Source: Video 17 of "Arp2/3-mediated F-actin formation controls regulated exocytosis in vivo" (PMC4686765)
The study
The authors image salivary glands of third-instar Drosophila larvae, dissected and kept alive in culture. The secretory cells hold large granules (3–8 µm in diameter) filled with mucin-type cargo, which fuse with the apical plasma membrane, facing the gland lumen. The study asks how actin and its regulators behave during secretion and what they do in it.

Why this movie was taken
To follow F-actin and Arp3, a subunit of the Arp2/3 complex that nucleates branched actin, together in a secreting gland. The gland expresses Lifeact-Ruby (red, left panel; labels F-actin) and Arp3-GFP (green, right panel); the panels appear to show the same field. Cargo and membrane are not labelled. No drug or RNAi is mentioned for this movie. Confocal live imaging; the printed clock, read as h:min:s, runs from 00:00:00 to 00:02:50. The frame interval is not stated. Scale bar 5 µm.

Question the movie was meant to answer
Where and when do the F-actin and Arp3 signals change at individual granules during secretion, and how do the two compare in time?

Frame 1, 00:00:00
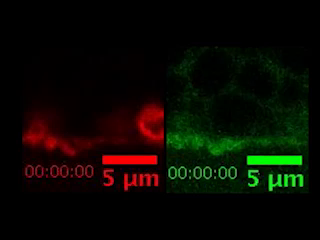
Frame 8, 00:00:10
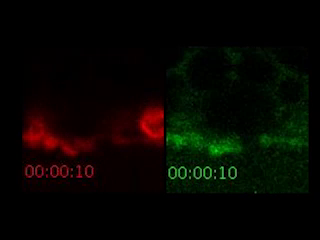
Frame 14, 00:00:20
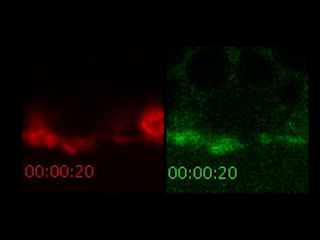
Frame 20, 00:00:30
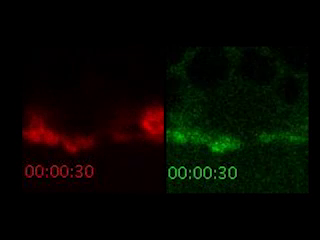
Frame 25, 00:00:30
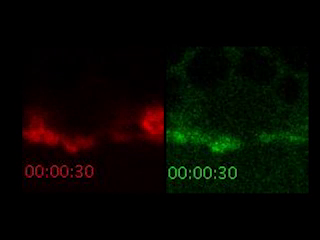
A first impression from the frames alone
Granule swells and the cortex opens wide at least one time step before luminal haze enters. At 00:00:10 the Arp3-free interior has already grown from about 5 × 3 to nearly 7 × 5 µm, and both markers show a cortical gap about 1.5 µm wide. The interior is still as dark as the unfused granules. The haze appears only at 00:00:20 and approaches the luminal level over the next 20 s. The deep unfused granules also seem pushed away from the lumen, which argues that some of the growth is real. If luminal fluid carrying the haze had caused the swelling, haze should already be inside. Inference: an early narrow pore may pass water and ions, hydrating the mucin, before larger molecules can enter. Alternatively, membrane or a second granule is added, or the actin cortex clears well before a wide pore exists. The gap in the cortex should therefore not be taken as the size of the pore. A focal shift could still explain part of the growth.

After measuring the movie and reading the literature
Granule swells before faint green glow enters
In the one fly salivary-gland granule that could be tested, the granule had swollen and the actin layer beneath it had opened in an image where its inside was still almost as dark in green as unfused granules; the faint green glow of the gland lumen filled it over the next 30 seconds.

Fused glue granules take up water and swell before actin squeezes them empty. The first reader saw swelling and cortical opening ahead of entry of the faint luminal haze. The decisive test, two probe sizes in one granule imaged fast, does not exist in these files, so the mechanism is untested.

What is seen is one granule of one, in green. The movie has 18 real images about 10 s apart. At 10 s the shadow has grown from about 10-13 to 24-31 um2, a rough outline, and Arp3 and F-actin both drop in a gap beneath it. The interior has gone only 5% of the way to the lumen level, then 40, 60 and 80% at 20, 30 and 40 s. The cortex stayed still while two of three deep-granule windows moved 0.3-0.4 um away, so a focus change alone is unlikely.

Several measurements go against a strong reading. The faint red interior may already rise at 10 s. The green curve could start just after that image, so 'at least one time step' is too strong. The growth exceeds the paper's mean of about 1.4-fold, so part may be a section effect.

Small probes show the reverse order. In the one granule of Supplementary Movie 6, 10-kDa dextran is at about 76% of lumen before any swelling, under an intact cortex; both changes appear in the next image, 20 s later. In Supplementary Movie 2, two of four followed granules brighten about 2.3-fold before most of their swelling; one brightens without swelling and one cannot be judged. Brightening as loss of acidity is inference. In these few granules, then, a pore seems to exist before swelling and before the cortical gap. That fits the reader's narrow-pore idea and the warning that the gap is not the pore, but does not show that every opening causes swelling.

Whether the late haze means size filtering or merely slow diffusion cannot be settled: the haze is unidentified and the probes sit in different granules.

The paper reports swelling, with hydration as likely cause, cortical clearing and early dextran. Figure 4b is this granule but begins after these steps. I did not view the plots of Supplementary Figure 3b, read only by legend, because calls ran out. The nearest paper I opened, PMC10501449, measured swelling in 3D and a pore widening for about a minute. What my searches leave as new is small: in one granule a luminal signal lagged swelling and cortical opening, a modest case of pore-limited exchange.

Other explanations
1. Ordinary diffusion lag through a small pore into a gel, no size filter (about 27%). FOR: green onset extrapolates to near 10 s; red may already be in. AGAINST: if a doubled volume were filled by haze-bearing lumen fluid, the mean interior would be about half the lumen level; green is 5% (assumes the growth is real).
2. Focus or section shift makes most of the growth (about 15%, and a likely partial contributor). FOR: growth larger than the paper's mean; 0 s shadow blurred and off-centre; one displacement window disagrees. AGAINST: cortex and neighbouring actin ring stay put; later actin ring is large; published 3D swelling.
3. A second granule or membrane added (about 5%). FOR: size jump is large. AGAINST: no neighbour seen to vanish in plane; the paper saw no compound fusion in controls.
4. Cortex clears and granule enlarges before fusion (about 3%). FOR: in Supp. Movie 8 a shadow grows from about 41 to 50 px over about 70 s while the cortex thins, before the actin coat; no fusion probe. AGAINST: in the 1 dextran granule fusion precedes both.

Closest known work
Nearest opened: PMC10501449 (opened at matching passages): same gland; swelling marks fusion onset, 27% area and 47% volume in a 3D example; pore widens for about 68 s to 1.6 um before actomyosin. Same: swelling comes while the pore is not yet wide. Differs: the passages I read do not compare entry of luminal solutes by size. PMC4686765 (source, opened): swelling, cortical hole and early dextran; does not compare their order. Not opened, abstract only: PMC10038153 (Swip-1, cleared at the fusion site), PMC4265738 (pore diameter from dye diffusion in lamellar bodies), PMC10357034 (pore permeability range in fly synapses). What is left as new: only that, in one granule, a faint luminal green signal lagged swelling and cortical opening.

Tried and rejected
Global thresholding leaked to the panel edge; replaced by ray outlines, themselves unusable at 20-30 s as contrast vanishes. Red ring width at 50-60 s picked neighbouring actin and was dropped. Red interior as a haze probe: goes against the reading, too blocky to decide. Supp. Movie 2: event 216 failed; event 287 width before brightening merges with neighbours; event 395 brightened with no swelling (counts against); event 36 merges in many early frames but is clear from frame 31; the half-maximum width is itself affected by brightness. Supp. Movie 6 lumen in a check lay outside the panel; remeasured in a check. Correction to the first version: Supp. Movie 2 has no actin marker and is no longer counted for swelling relative to actin.

